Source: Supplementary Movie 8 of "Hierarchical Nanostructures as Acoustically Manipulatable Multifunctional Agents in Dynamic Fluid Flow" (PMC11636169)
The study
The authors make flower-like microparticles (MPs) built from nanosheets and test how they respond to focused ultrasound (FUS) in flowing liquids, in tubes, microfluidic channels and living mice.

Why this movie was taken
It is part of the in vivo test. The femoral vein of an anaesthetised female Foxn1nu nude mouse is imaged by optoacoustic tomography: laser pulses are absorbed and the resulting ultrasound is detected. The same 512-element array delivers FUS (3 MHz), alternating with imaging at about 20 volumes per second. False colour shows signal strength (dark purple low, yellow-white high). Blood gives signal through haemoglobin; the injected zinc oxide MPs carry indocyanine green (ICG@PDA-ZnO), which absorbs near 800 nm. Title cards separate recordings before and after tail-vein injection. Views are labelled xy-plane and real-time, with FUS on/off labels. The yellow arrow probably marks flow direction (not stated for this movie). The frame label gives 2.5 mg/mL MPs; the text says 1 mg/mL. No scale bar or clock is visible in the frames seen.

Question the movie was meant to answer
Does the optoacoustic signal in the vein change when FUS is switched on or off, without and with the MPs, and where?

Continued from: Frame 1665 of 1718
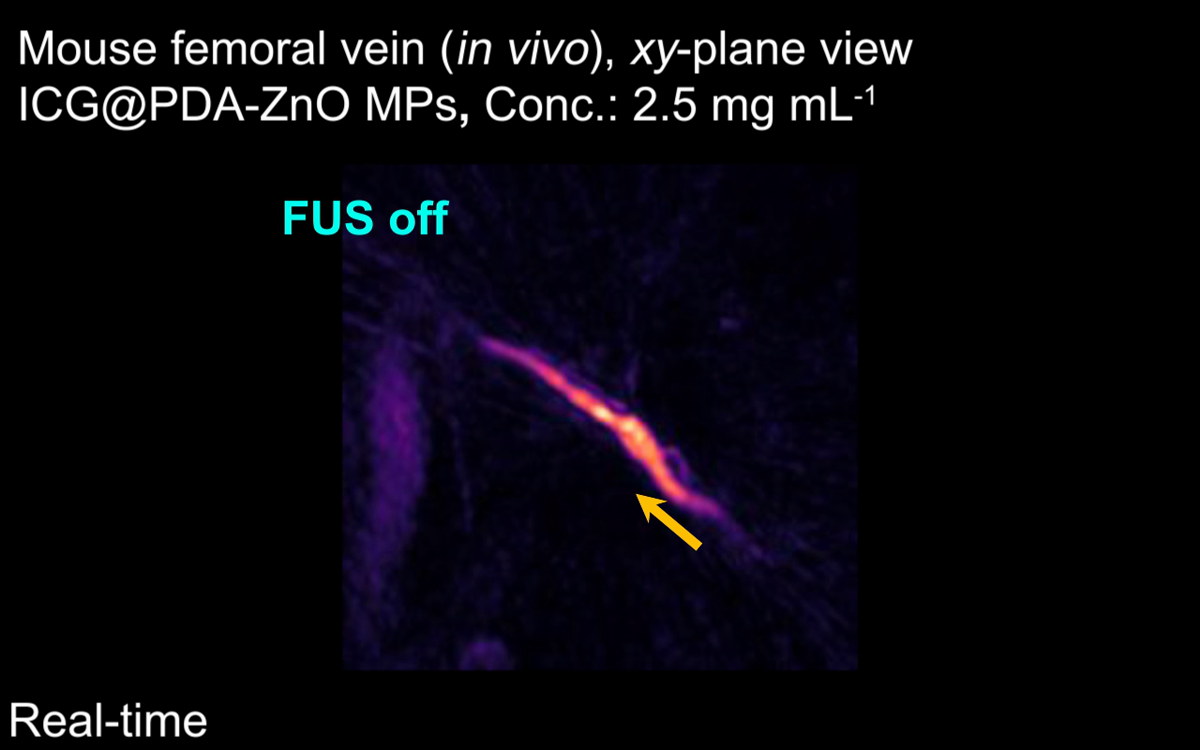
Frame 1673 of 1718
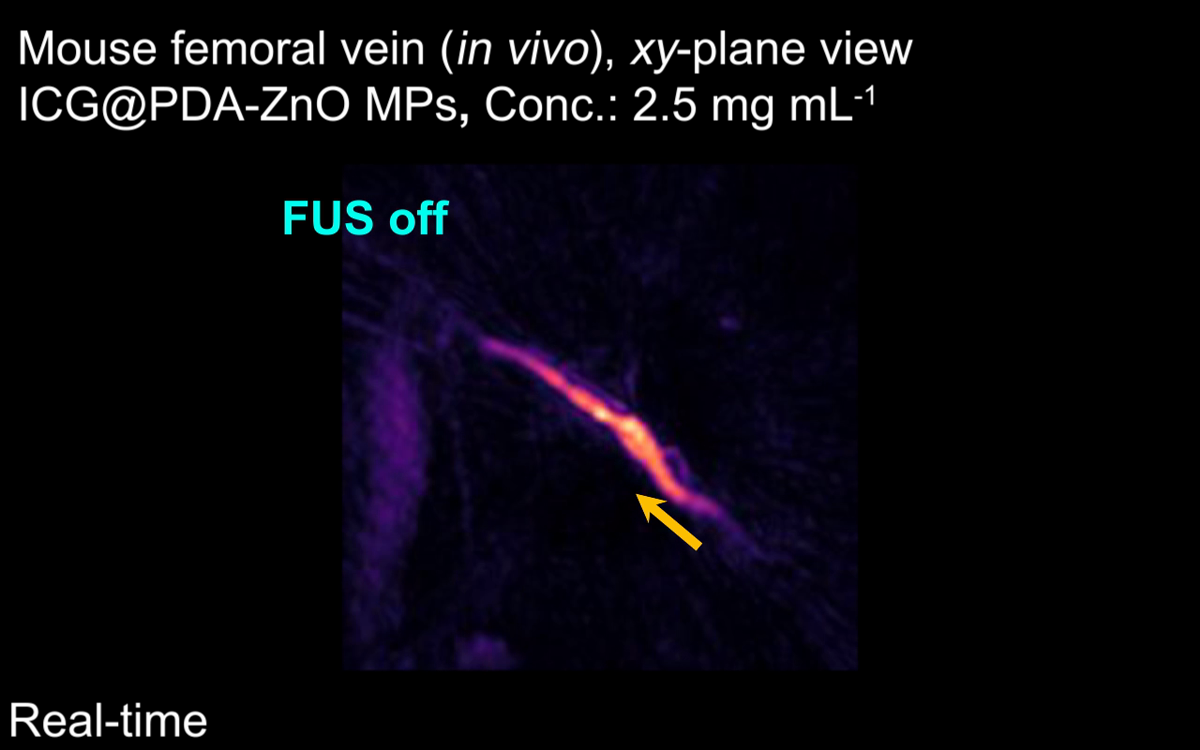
The vein stays refilled with ultrasound labelled off: haemoglobin signal runs through the former focus, and neither the dim core nor the rim returns. The release or recovery is therefore over, and nothing in this fraction of a second suggests that particles are gathering again.

The compact spot just downstream of the side-vessel junction flashes once more while the rest of the vein and the thigh dim together, and all then return to their earlier levels. A circulating particle cluster crossing this stretch should shift toward the trunk, but the spot brightens and fades in place, as it did before injection. A brief limb movement with a breath, which would alter how this uneven stretch is reconstructed, is one possible cause, though breathing is not recorded here. A detection fluctuation is another, with display rescaling probably exaggerating either. The flash says nothing about how many particles remain in the blood.

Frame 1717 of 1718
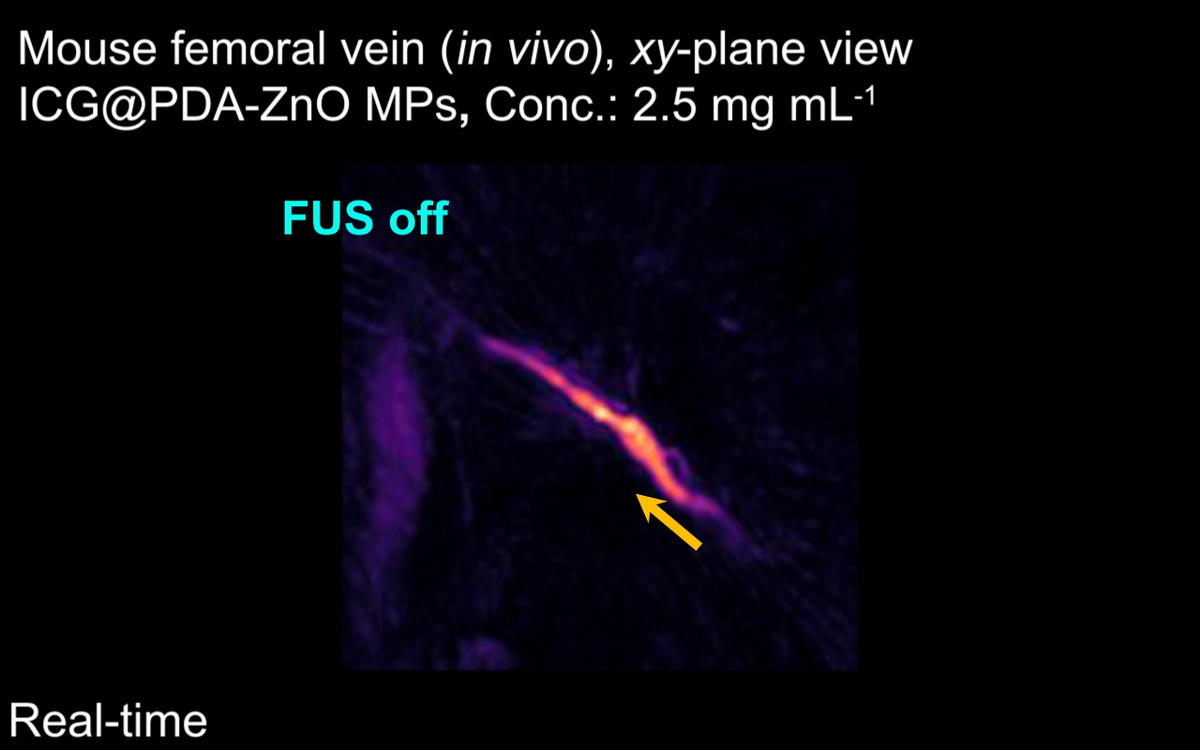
The femoral vein ends the movie refilled: with ultrasound labelled off, haemoglobin signal still runs through the former focus, and neither the dim core nor the rim returns. The compact spot near the side-vessel junction flashes in place once more, with vein and thigh dimming together, about 42 frames after the last flash and at the same spacing as several before it. That is about 1.4 seconds at 30 frames per second, or 43 per minute, close to the 40 to 45 breaths per minute of deeply anaesthetised mice (PMC10769950), so breathing is a plausible cause, though the playback rate is assumed and no sideways shift of the limb accompanies the flashes.

Taken together, the vein lost signal at the focus under ultrasound and regained it around switch-off. The vein as a whole gained signal against the thigh around injection and kept most of it, as circulating indocyanine green or a fuller vein would produce, but the focus never outshone the neighbouring blood. A held cluster displacing red cells or disturbing the signal would fit, as would a soft wall pushed by the sound. Since a break at the same site appeared before injection, this movie supports a reversible ultrasound effect but does not by itself prove particle trapping.

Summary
The femoral vein carries blood from the hindlimb toward the trunk, and haemoglobin gives it a strong optoacoustic signal. Ultrasound could hold particles there by radiation force or streaming, but it can also push soft tissue or disturb imaging. No clock is shown, so times are frame numbers; no cut is evident within the recording. Blood first filled a continuous vein (157). A dip and beads began at the later-marked focus at about 245 to 256, before the pre-injection ultrasound label (271), and deepened by about 295 into a short break at roughly half the starting signal, which outlasted the label. From about 520 to 640 the faint ends of the vein brightened against the thigh, starting before the post-injection label (589). The break partly filled into a dim core with a rim, recognisable by about 616 and largely steady to 1285, while the vein above the junction broadened to about 1.75 times its starting width. After a brief further dimming, the site refilled from about 1470, was largely bridged at "FUS off" (1501), and stayed filled to 1717.

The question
Partly answered. The signal changes locally at the focus, just downstream of the side-vessel junction. Without particles, ultrasound was accompanied by a dim break; with them, by a rimmed dim core; the column was restored over a few seconds around "FUS off". Labels do not track the changes closely, so ultrasound was probably on without interruption from about 250 until shortly before 1501. Particles cannot be separated from a direct ultrasound effect: the control already shows a break, the focus brightens after injection but never exceeds its neighbours, and no cluster is seen leaving. In the authors' tube recording (Movie S7), where no blood competes, some foci instead appear as compact strong spots. The movie supports a reversible, ultrasound-associated change but does not by itself prove trapping.

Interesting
First, the focus shows an open break before injection (489) but a rimmed core afterward (from about 616), which turns back into a narrow break before closing (about 1445). A packed cluster excluding red cells could produce this, as could a partly flattened vein or reconstruction error. Confidence that the shapes differ is high; the cause is uncertain. Alternating wavelengths could separate dye from haemoglobin, with ultrasound imaging of the wall and dye-free particles as controls.

Second, both faint ends of the vein gained roughly 70 percent against the thigh between about 500 and 750, and most of that remained with ultrasound off. The middle gained only about a tenth but broadened, partly before injection, and did not narrow when the break closed. Circulating dye, a fuller vein or display compression at the peak could contribute. Confidence in the change is high, in its cause low; fixed-scale recordings with a vehicle injection would test it.

Third, a compact spot near the junction flashes in place at about 42-frame spacing, before injection and with ultrasound off, so neither particles nor ultrasound is required. At 30 frames per second this is 43 per minute, near the 40 to 45 breaths per minute reported under deep isoflurane (PMC10769950), but no sideways shift accompanies it. Confidence in the spacing is high, in breathing as cause low to moderate; simultaneous respiration recording would help.

